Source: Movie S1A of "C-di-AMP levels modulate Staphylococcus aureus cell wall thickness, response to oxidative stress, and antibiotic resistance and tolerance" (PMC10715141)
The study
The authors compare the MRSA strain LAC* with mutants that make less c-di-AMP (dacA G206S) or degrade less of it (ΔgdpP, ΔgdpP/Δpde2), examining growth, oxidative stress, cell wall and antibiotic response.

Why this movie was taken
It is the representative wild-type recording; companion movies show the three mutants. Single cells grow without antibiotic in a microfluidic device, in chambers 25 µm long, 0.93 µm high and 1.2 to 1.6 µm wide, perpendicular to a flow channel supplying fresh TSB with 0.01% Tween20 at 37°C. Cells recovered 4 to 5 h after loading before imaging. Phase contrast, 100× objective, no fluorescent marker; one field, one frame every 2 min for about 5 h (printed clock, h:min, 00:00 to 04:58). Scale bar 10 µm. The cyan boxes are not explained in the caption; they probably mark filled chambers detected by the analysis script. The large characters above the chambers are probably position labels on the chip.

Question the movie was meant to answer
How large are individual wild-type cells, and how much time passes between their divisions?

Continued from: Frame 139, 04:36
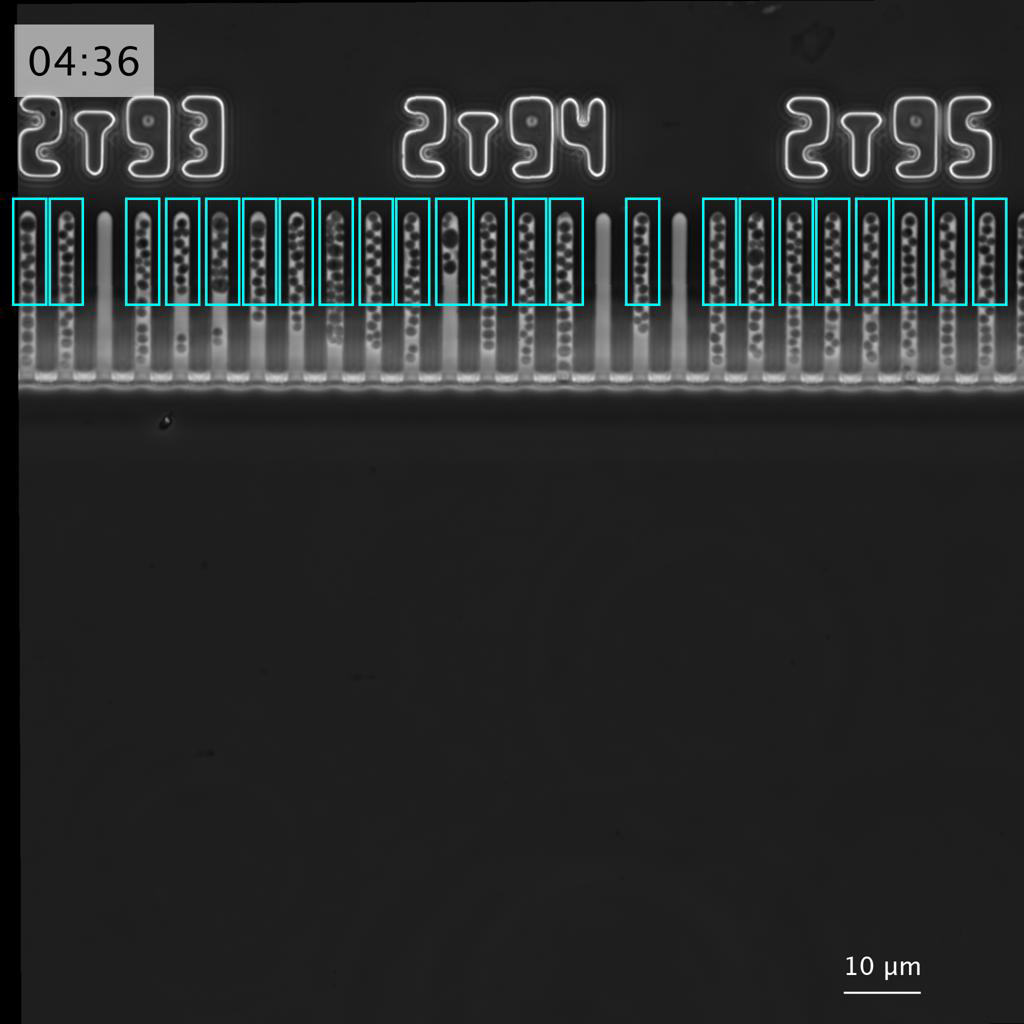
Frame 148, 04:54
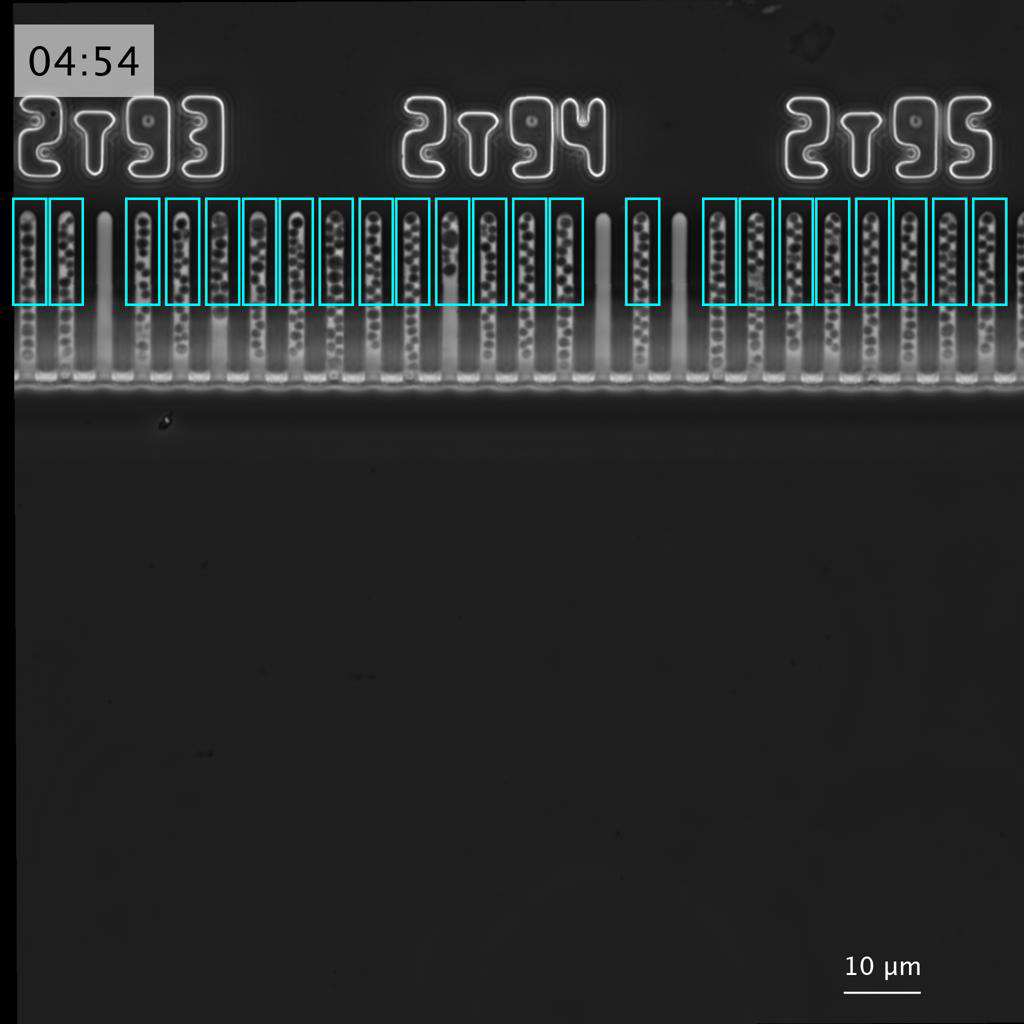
Two enlarged wild-type cells lose their contents in the same two minutes. In the first chamber left of the 2T95 label, a cell well over 2 µm across is smooth and dark at 04:36 and a pale body at 04:38, and its enlarged neighbour fades over the following minutes. The remains are deformed and pushed outward as cells behind them grow. In the leftmost chamber, the large innermost cell changes the same way at 04:38. Loss of phase-dark cytoplasm within one frame is what lysis looks like; here no drug is present, so failed division, wall stress or confinement could be responsible.

Beneath 2T94, the chamber with the oversized cell is repopulating slowly. A small cell outside it splits at 04:48, making about six bodies, while the oversized cell and the larger dark one remain whole.

The isolated lineage's file extends from about 15 to 18 or 19 µm. Nearer 2T93, the first thinned file rejoins its detached cells by 04:44, mainly by sliding; the middle one loses its detached cells by 04:44 and gains from about 11 to 14 µm; the third lengthens by about a third, to 19 µm.

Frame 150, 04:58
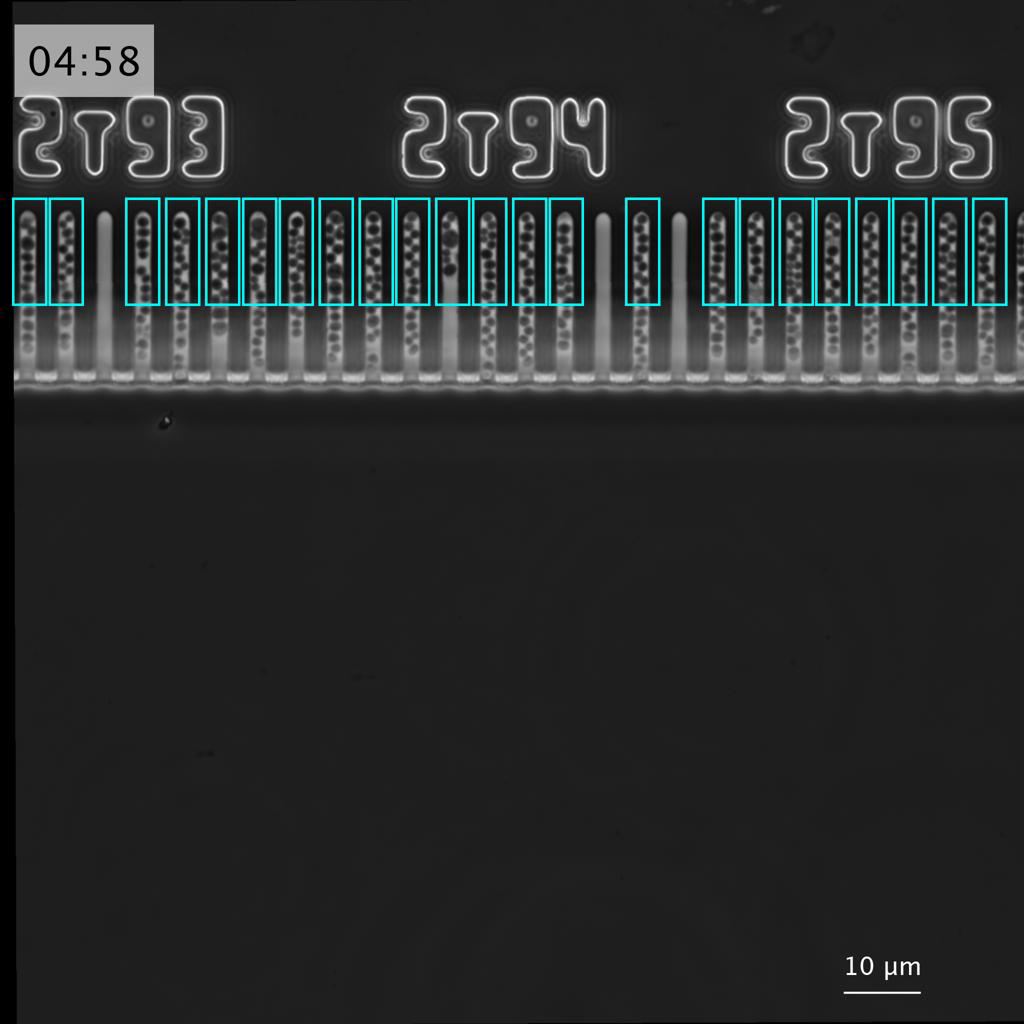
The wild-type populations end the recording still producing and exporting cells. Four minutes of growth should add only about 10%, so the larger shifts are mainly slippage. The middle of the three thinned files extends from about 14 to 16 µm, more than growth alone would give. Two files near the left side of 2T94 that had reached their mouths now end a few micrometres deeper, probably after losing outer cells, while another advances to its mouth.

The isolated lineage also reaches its mouth. A chamber that held one dark founder before the split at 03:10 is full less than two hours later, so growth was sustained through repeated divisions.

The oversized cell beneath 2T94 is still unsplit, almost two hours after it began to swell, which is more than four typical cycles; the small cells on either side of it, daughters of recent splits, remain in place. Its cell cycle has probably failed rather than slowed.

The closed ends thus hold what the recording was meant to give: innermost cells that can be followed through many divisions, set against a minority that swell or lyse.

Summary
Wild-type *S. aureus* cells enlarge and divide in chambers closed at one end, and surplus cells leave through the open mouths. Each division appears as a round, dark cell that becomes two smaller, paler daughters within one two-minute frame, often jolting the whole file. Most files stay around 15 to 20 µm because births and exits roughly balance, with export coming in bursts of slippage or washout followed by regrowth. The rightmost complete chamber, flushed by 01:42, is nearly full by 02:56. The isolated chamber holds one dark founder that divides at 03:10, its descendants number two, four, seven and about eleven by 04:22, and its file reaches the mouth by 04:58. A minority of cells leave this cycle. Some swell to about 2 to 2.5 µm without splitting, in several chambers, and at least nine cells turn from dark to pale in place, probably by lysis, for example at 00:58, 01:46, 02:52, 04:18 and, in two chambers, 04:38.

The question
The movie answers it well for innermost cells. Following the innermost cell by eye in five chambers with continuous lineages gives 51 intervals between divisions: mean and median about 26 minutes, standard deviation about 4, range 16 to 36. The two-minute frames limit each interval, and choosing clear lineages leaves out failing cells. The isolated lineage agrees, with most intervals from 20 to 30 minutes and one of 46. Normal cells are roughly 1 to 1.5 µm across, about 1.4 µm just before the founder splits. Halos and neighbours blur this, but it fits the average of 1.19 µm reported for this strain (PMC3164647). Septum formation itself is not visible, so intervals run from separation to separation. A size distribution needs segmentation.

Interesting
First, the oversized cells. One beneath 2T94 swells from about 1.6 µm at 03:06, passes 2.4 µm and is still undivided at 04:58, while small cells beside it divide. Blocked septation or chromosome segregation are possible causes; I am confident of the missed divisions, not of why. Membrane and DNA dyes with an FtsZ reporter would distinguish them.

Second, lysis without antibiotic. Several lysing cells were enlarged, and some shrank and darkened first, as if turgor were lost. Spontaneous autolysis, confinement or light could contribute. A membrane-impermeant DNA dye, lower light dose and taller chambers would separate these, and a c-di-AMP mutant would test whether turgor matters.

Third, oversized cells can act as plugs. In the last occupied chamber beneath 2T94, one is pushed outward from about 9 to 20 µm between 02:12 and 02:56 with cells packed two or three abreast behind it; after it leaves, single file returns by 03:02. Crowding probably builds pressure that is then released. Tracking wall bulging, or wider chambers, would show whether this explains some of the sudden flushes.

